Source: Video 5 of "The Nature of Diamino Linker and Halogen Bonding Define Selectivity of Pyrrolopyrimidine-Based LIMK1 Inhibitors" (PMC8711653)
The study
The authors synthesise analogues of a known pyrrolopyrimidine inhibitor of the kinases LIMK1 and LIMK2, which phosphorylate cofilin and so regulate the actin cytoskeleton. They test the compounds in kinase assays, by docking and on cultured cells.

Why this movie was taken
It belongs to the scratch assay. C6 cells were grown to confluence in a 24-well plate, an artificial wound was scratched through the middle of the well, and inhibitor was added directly before imaging. The conditions were untreated cells and compounds 1, 22, 23, 24, 25 and 26. Neither the file nor the frames say which condition this is, so the treatment is unsure. Single panel, label-free phase contrast in greyscale, ×10 objective, 37°C and 5% CO2. Stated imaging is one frame every 10 min for 24 h; whether the file covers exactly this period is not known. No clock or scale bar is visible in the frames supplied.

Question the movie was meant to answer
How do the cells on either side of the scratch behave over time under this condition?

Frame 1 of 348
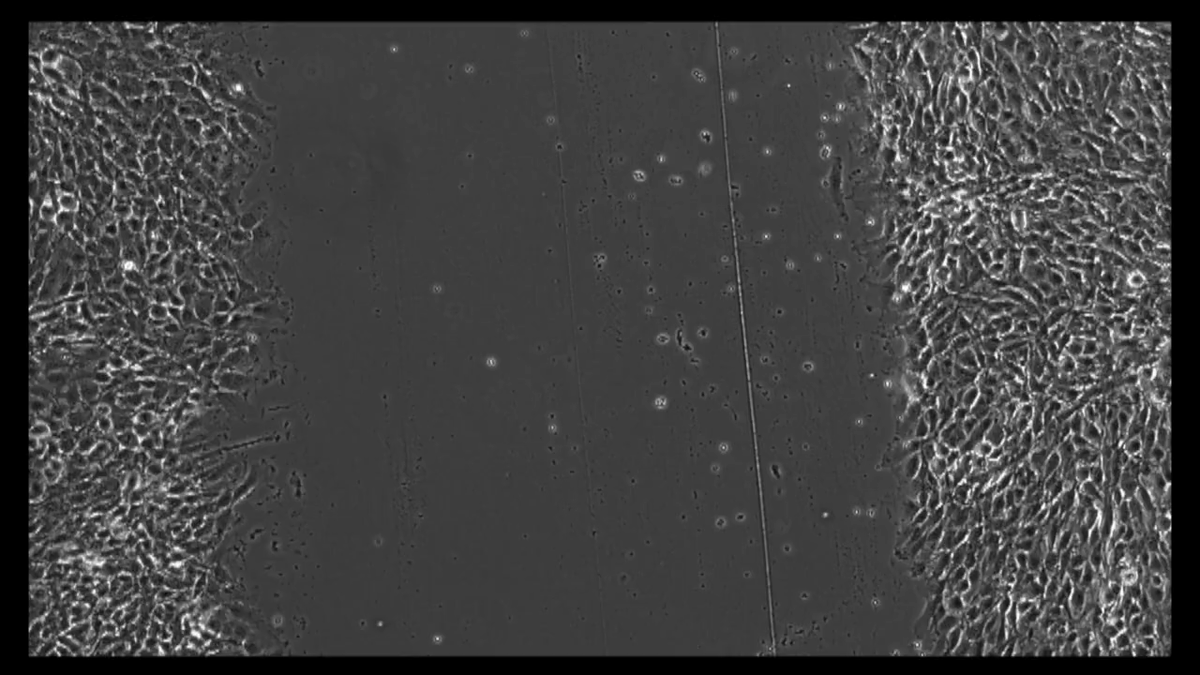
C6 cells, a rat glioma line, form a dense sheet on each side of a fresh scratch, and the assay asks how they recolonise the bare plastic between them. In other work, removing neighbours lets edge cells polarise toward the free space: Arp2/3-driven actin polymerisation pushes out lamellipodia, adhesions to the substrate give traction, and actomyosin contraction brings the cell body forward. Cofilin severs old filaments and recycles actin for this cycle. LIMK1 and LIMK2 switch cofilin off by phosphorylating it, so an inhibitor should leave more cofilin active and disturb the balance between filament assembly and turnover. Whether these cells received inhibitor is unknown, and gap closure would also include any contribution from cell division.

At this moment the wound is open and essentially uninvaded. Behind both margins the cells are packed into a polygonal-to-spindle mosaic, with local streams of aligned cells and a few rounded, phase-bright cells that may be dividing or detaching. The margins are ragged, and most front cells show no broad lamellipodia at this magnification; the few thin extensions into the gap could be early protrusions or remnants stretched by the scratch. The small round bodies in the gap are probably dislodged cells and fragments.

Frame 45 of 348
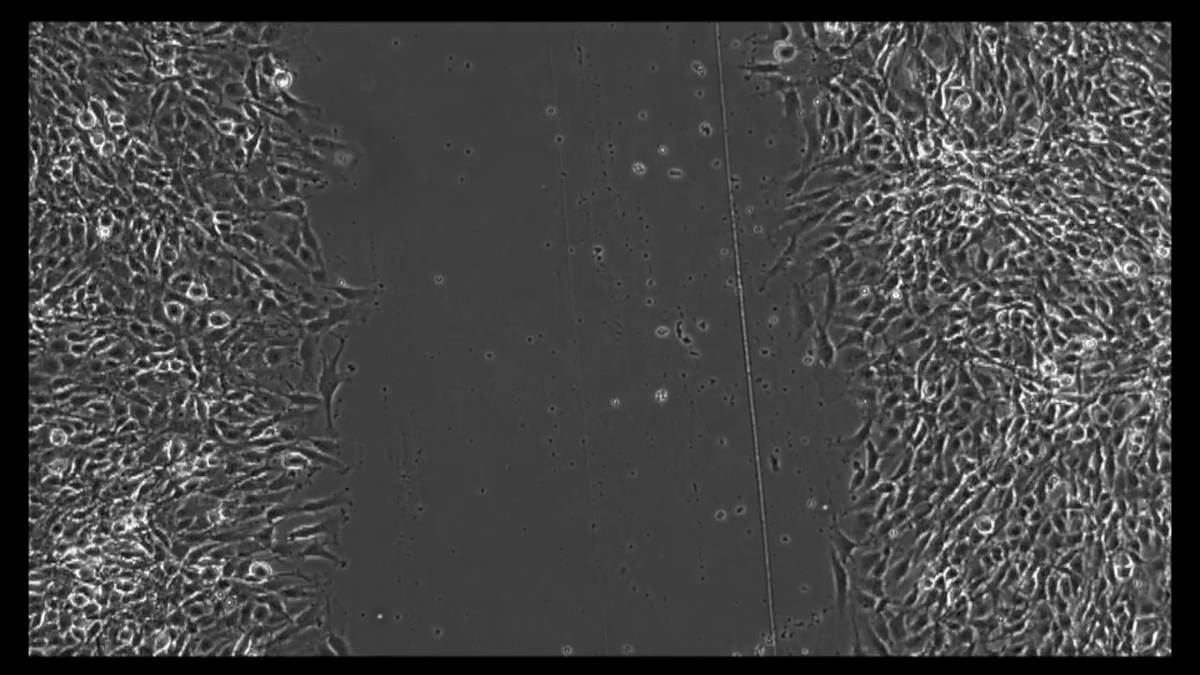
Both sheets have begun to migrate into the wound, after a short lag. The margins barely shift at first, then front cells lengthen and both sides advance by similar amounts, narrowing the gap by roughly a fifth to a quarter. The lag probably reflects edge cells polarising and building new adhesions before traction can move them.

The left front has become a fringe of spindle cells pointing into the gap, while parts of the right front include cells lying along the margin. Front cells are flatter and less crowded, but most remain close to the sheet: a loose, streaming advance typical of glioma cells, with weaker cohesion than an epithelium. Scattered rounded, phase-bright cells appear behind the margins, some probably mitotic, so division may add pressure or cells. The directed elongation argues that migration contributes substantially.

Whatever the treatment, these cells can still polarise and move; without a control, LIMK dependence cannot be judged.

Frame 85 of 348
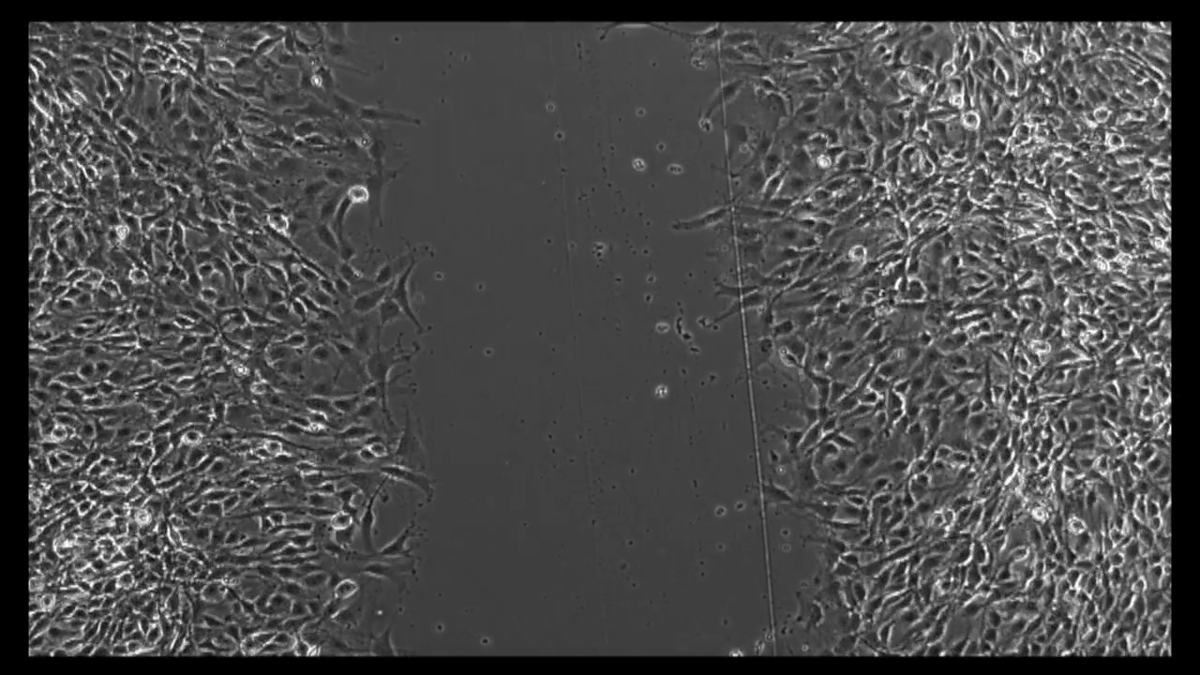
Both sheets keep migrating into the wound at a fairly even pace, with no sign of a second lag, and the remaining gap narrows by roughly another quarter. On the right, front cells that lay along the margin have largely given way to spindles pointing into the gap, several of which now cross the fine line on the plastic, so it is no absolute barrier. One elongated cell leaves the upper right front: it first heads straight into the gap across the line, then turns toward the field's upper edge, still trailing a long, thin process back to the sheet. A C6 cell can thus move its body well ahead of its neighbours, though it has not clearly let go of them.

Behind the right front, cells also drift toward the gap, fast near the edge and hardly at all near the field's border. Such a gradient should spread the intervening rows apart, which division alone would not do. These cells look flatter too, but the same fading reaches the slow, deepest cells, so a change in image contrast may explain part of it. On the left, branched leading cells leave small openings behind them, consistent with weak cohesion. A rounded cell near that front may be mitotic, but no division is resolved.

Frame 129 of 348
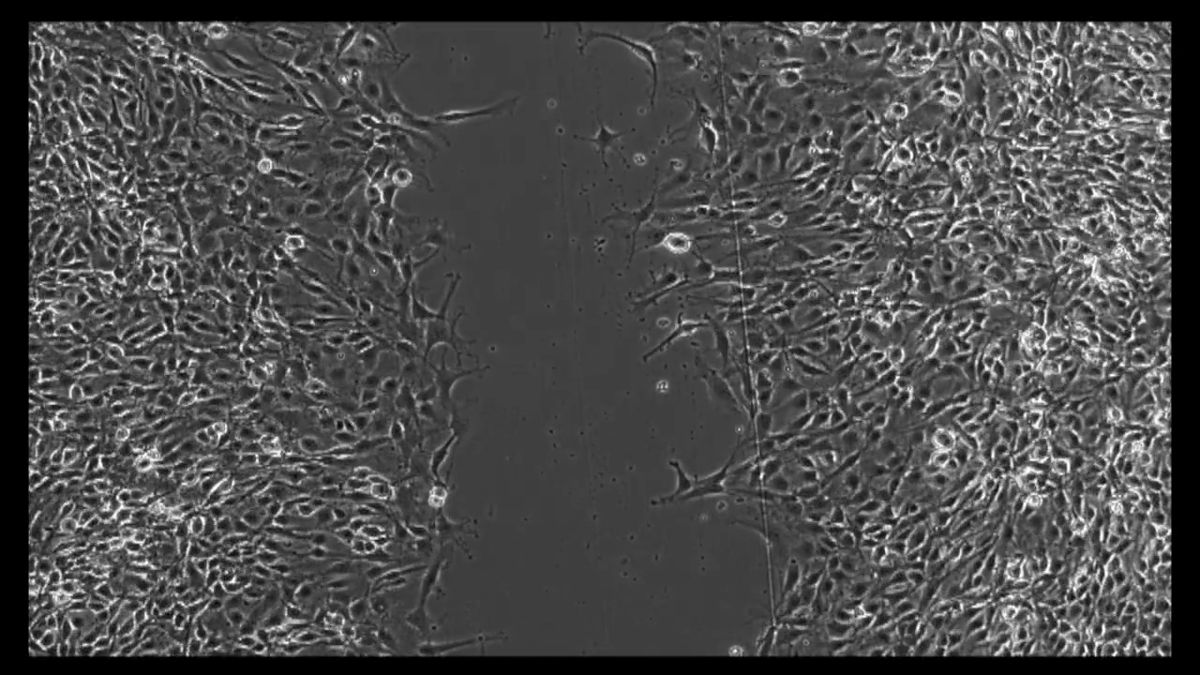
Both sheets keep invading, and the remaining gap narrows by roughly a third, but the right front now advances unevenly. Parallel spindle cells in its upper half stream well beyond the line on the plastic, while the lower margin lags near it and forms a bay beside a branched cell that has pushed ahead. Weak cohesion probably lets local leaders outrun their neighbours.

The scout from the upper right front pulls free of its trailing process, turns back from the field's edge and travels down the gap as a long spindle, then shortens and becomes star-shaped. This suggests lost front-rear polarity, with several protrusions competing while it reorients; without neighbours, it has little to bias its direction.

Division reaches the margins late in the interval. At the lower left front a spindle rounds up and within about 10 min becomes a tight doublet, as expected of late cytokinesis. A cell at the upper right front also rounds and is still single, so it is only a probable mitosis. Division thus adds cells at the front, but the long, gap-directed spindles still point to migration as the main driver.

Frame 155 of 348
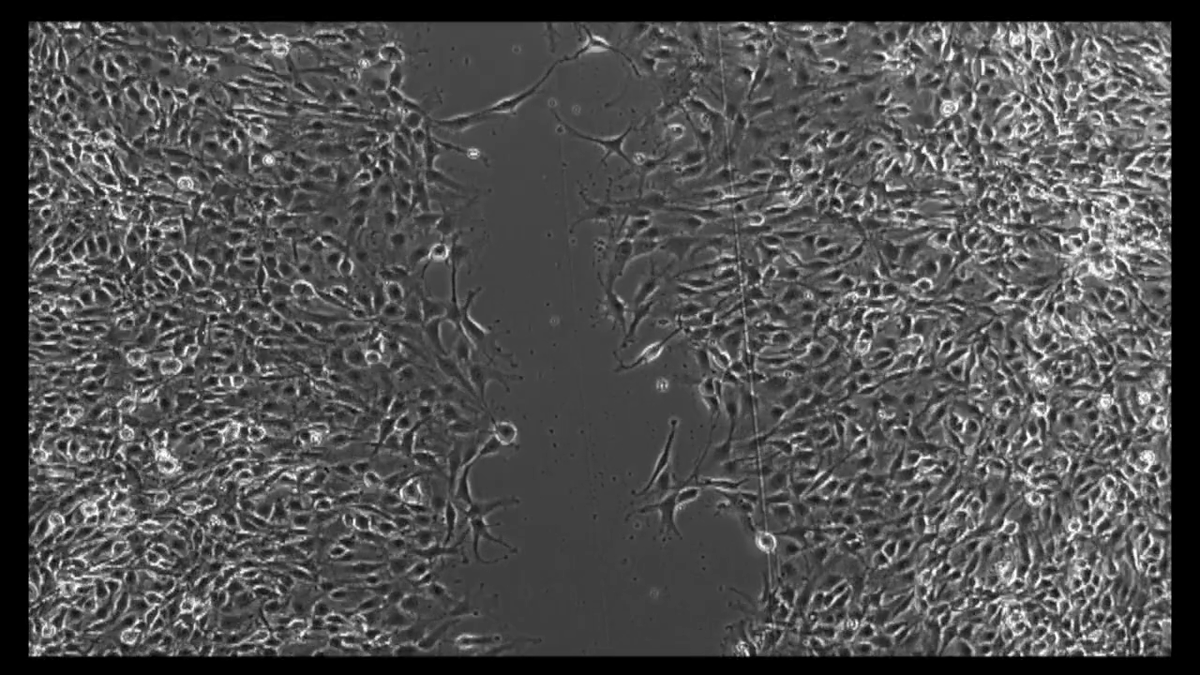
The two sheets now make what looks like their first bridge. Near the top, a left-front cell stretches across the gap until its tip reaches a cell from the right by the end of the interval, though phase contrast cannot tell adhesion from overlap. Elsewhere migration continues: the upper and middle gap narrows by about another third, while the lower right bay persists, its margin only just passing the line late on. There a second cell lying against the branched leader separates from it and lengthens into a spindle along the gap, while the leader itself stays almost in place, so local motility does not yet advance the margin.

The star-shaped solitary cell barely moves but regrows a long extension, and the right front closes in behind it.

Cells at the right front now visibly divide. The rounded cell there becomes a doublet by mid-interval, after about an hour of rounding, and its daughters flatten into the margin. A neighbour rounds and splits soon after, and a third, farther down the front, reaches a doublet late on. Front cells therefore retract, divide and respread where they are. New rounded cells appear at the left front. Deep in the right sheet, cells align into clearer gap-directed streams, fitting recruitment from behind the edge.

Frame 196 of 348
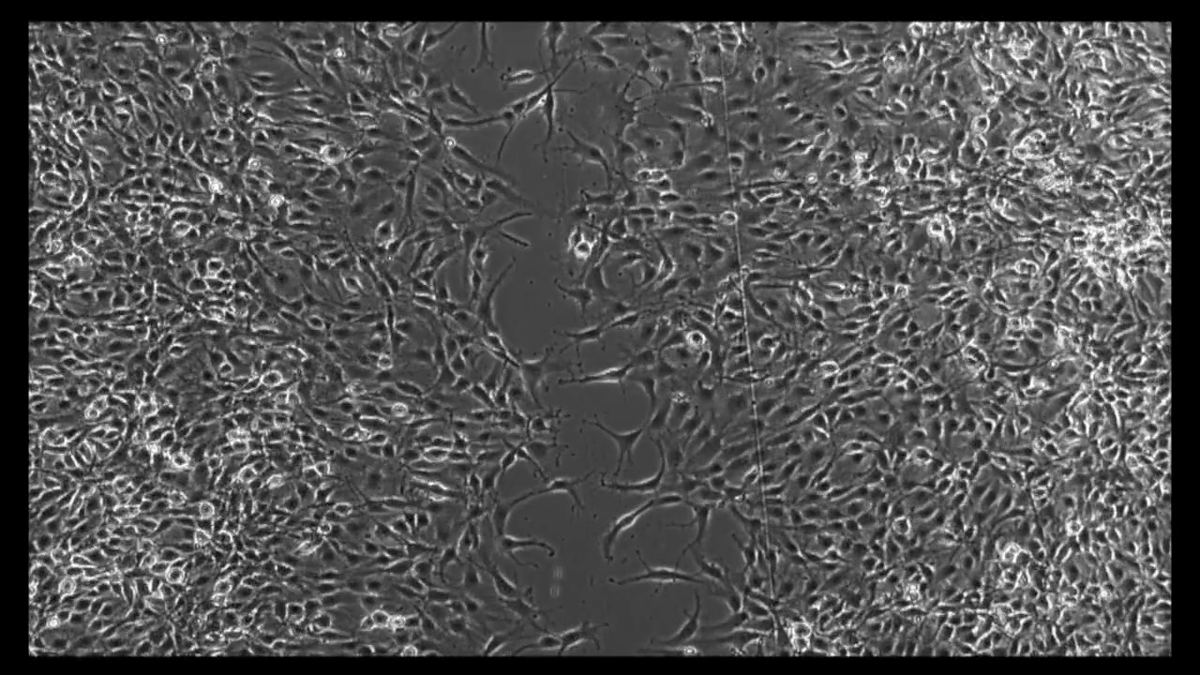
The two sheets are close to meeting: cells from both sides keep invading, and the gap shrinks by more than half, leaving a narrow, scalloped slit. Advance is still fairly even, so the faster proportional closure mostly reflects how little space remains. Around mid-wound, opposing processes come very close, but no clear second bridge is resolved.

The lower right front catches up, mainly in the second half of the interval. Spindle cells stream past the line and fill much of the bay around the branched leader, so the earlier lag was local and reversible.

At the top bridge, the right-hand cell rounds up, becomes a doublet and respreads within about half an hour, yet the link to its left-hand partner is kept. The solitary star-shaped cell elongates again and climbs to the bridge, while its rear end meets a process from the right front. The margins still do not zip shut from there; long cells appear to cross one another, suggesting weak contact inhibition and adhesion, although overlap in projection remains possible.

Other right-front cells divide early too, rounding, pairing and spreading again, and further pairs appear late. Division thus supplements migration right at the edge. A dense cluster deep in the right sheet stays put, so recruitment is uneven.

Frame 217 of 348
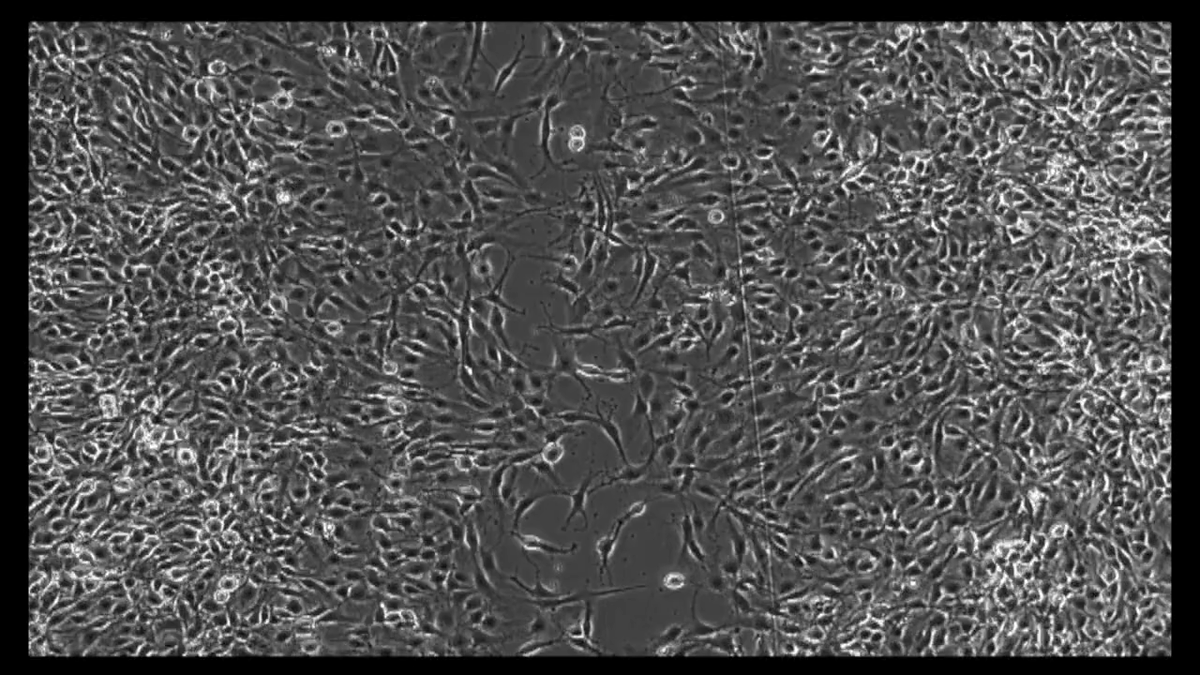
The C6 cells keep dividing inside the wound, now in the narrowing slit itself. At mid-wound, a long right-front spindle shortens into a bright round cell, becomes a doublet, and its two halves separate and lengthen, all within about an hour. Near the top, another cell at the edge of the gap rounds and ends as a doublet, probably in late cytokinesis, and one at the lower edge of the field also rounds and pairs. The sequence matches the earlier front divisions: invading cells retract and round, divide, then spread again, although rounding alone remains ambiguous, as for the cell near the lower right front.

Migration meanwhile breaks the slit into pockets. Opposing cells now overlap or touch at several places around mid-wound, and a long process from the left spans much of the lower gap, where the largest bare area persists. Contacts still do not zip the margins together; each pocket seems to be filled by individual cells.

Small thin patches widen deep in the right sheet as neighbours draw apart, consistent with weak cohesion, though flat cells with dark nuclei cover at least part of them. The dense cluster there looks looser only at the end, so its dispersal is uncertain.

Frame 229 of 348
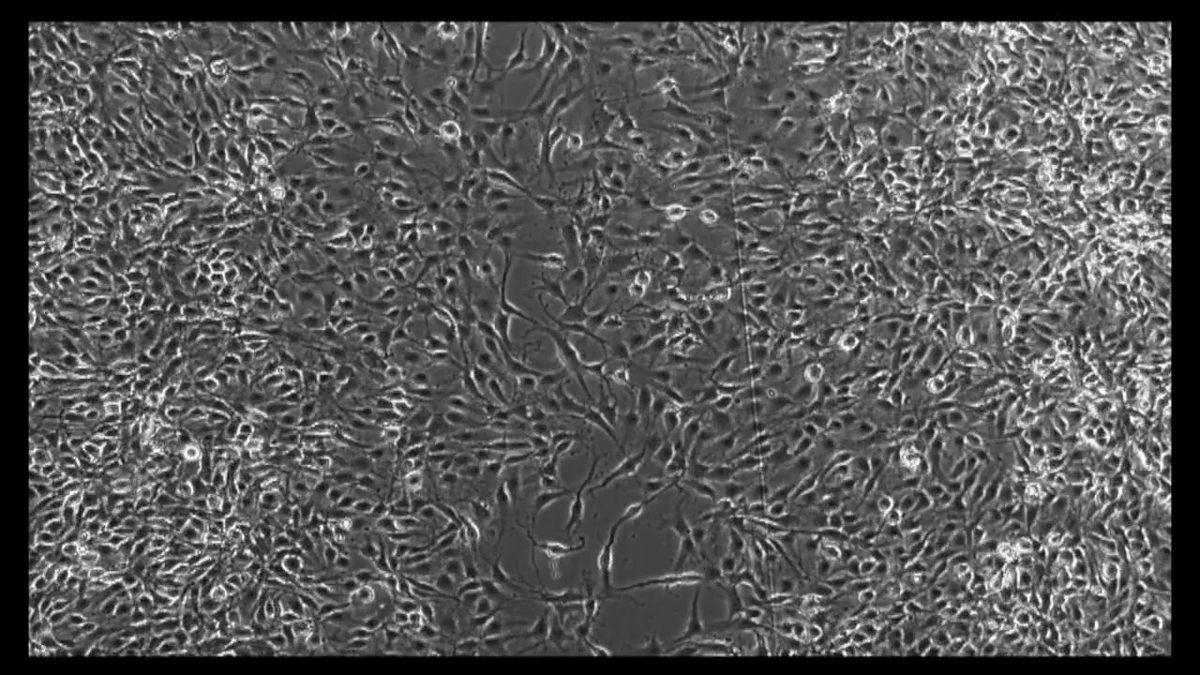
Cell division now adds cells directly in the largest remaining gap. The round cell near the lower right front, left ambiguous before, becomes a doublet by mid-interval, and its daughters then draw apart and flatten into a long profile across the opening. This confirms mitosis: the cell appears to complete cytokinesis and quickly rebuild adhesions. Their spreading reaches the long left-hand process, so that the two together span the lower wound, though contact and overlap look alike here. A second rounded cell behind the mid-right front also ends as a doublet. The upper doublet loses its brightness, probably as its daughters respread.

Migration still does most of the filling. Around mid-wound, left-front spindles extend obliquely among right-front cells, reducing the slit to a small pocket, while the branched cells below send long processes across bare plastic. Only part of the lower gap and small pockets above stay open.

Deep in the right sheet, cells keep shuffling but bright, crowded patches remain, so the possible dispersal there is not clearly supported.

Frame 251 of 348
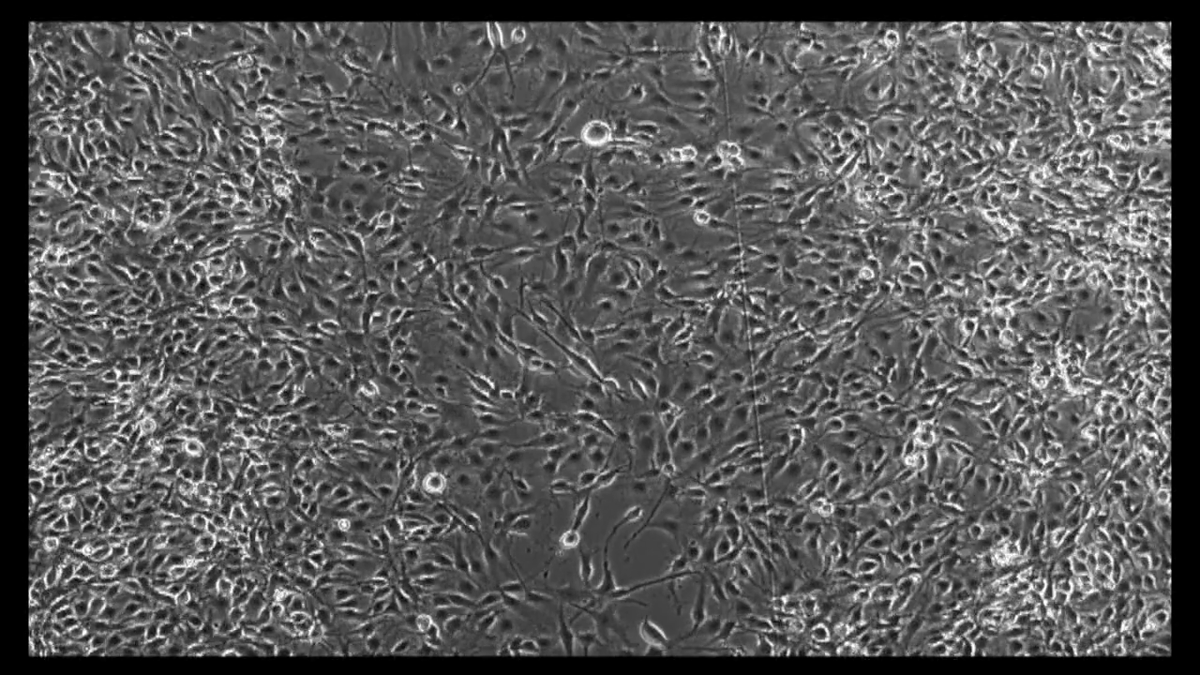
The invading C6 cells have now joined the two sheets across the upper and middle wound, leaving one main bare pocket below. Opposing spindles fill the last mid-wound space and mingle in oblique streams, so the old boundary is no longer distinct. The lower pocket shrinks by perhaps a third to a half, as left-front cells spread inward and others enter below the long cellular bridge. That bridge persists without drawing the margins together, consistent with filling cell by cell.

Division continues in the joined region: a mid-wound cell rounds, becomes a doublet and then dims as its daughters respread. Late on, a cell inside the lower pocket rounds while keeping a tail. Clustered round cells at the upper right fit recent divisions. Near the top a much larger cell rounds up in place and stays so for about 40 min; its size and lasting contact with neighbours make a giant cell entering mitosis more likely than a detached one that settled.

Deep in the right sheet, bright crowding shrinks to patches, and between them flat cells with dark nuclei become more widely spaced. This supports some thinning there, although a brighter background exaggerates it.

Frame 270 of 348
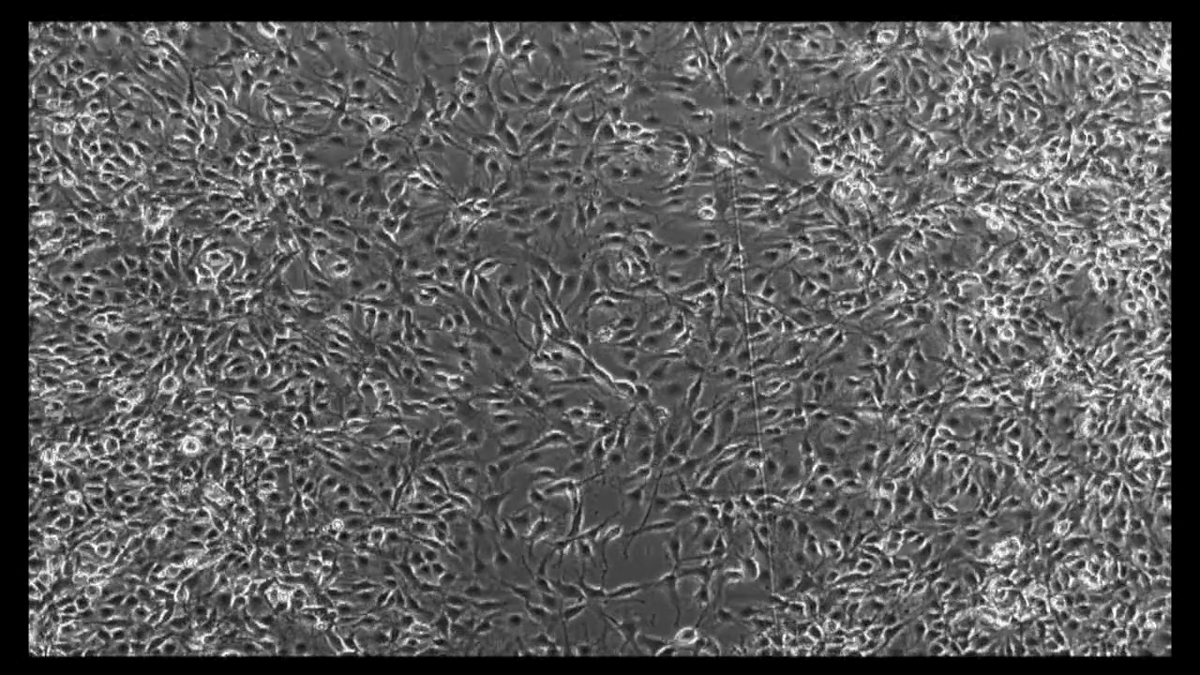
Cell division now contributes clearly to the healing zone. The large round cell near the top becomes a doublet early in the interval and soon dims as the daughters respread, confirming mitosis. A rounded cell on the left side of the lower wound does the same, and the upper-right round clusters flatten, as expected after recent divisions. At mid-wound another cell rounds, splits into a doublet and gives way to spindles, and at the upper right rim of the lower pocket a round cell pairs and respreads: two more clear divisions. Further pairs form farther left. The tailed round cell in the lower pocket simply lengthens again, with no daughters resolved.

Migration meanwhile keeps filling the lower pocket, shrinking it by about another third. Cells enter around its edges and lay processes across it, splitting the bare plastic into smaller openings while the long bridge persists. The joined region remains sparser than the flanks, so contact has not restored the original density. Cells deep in the left sheet keep rearranging, with no clear collective shift, which fits continued motility after the sheets join.

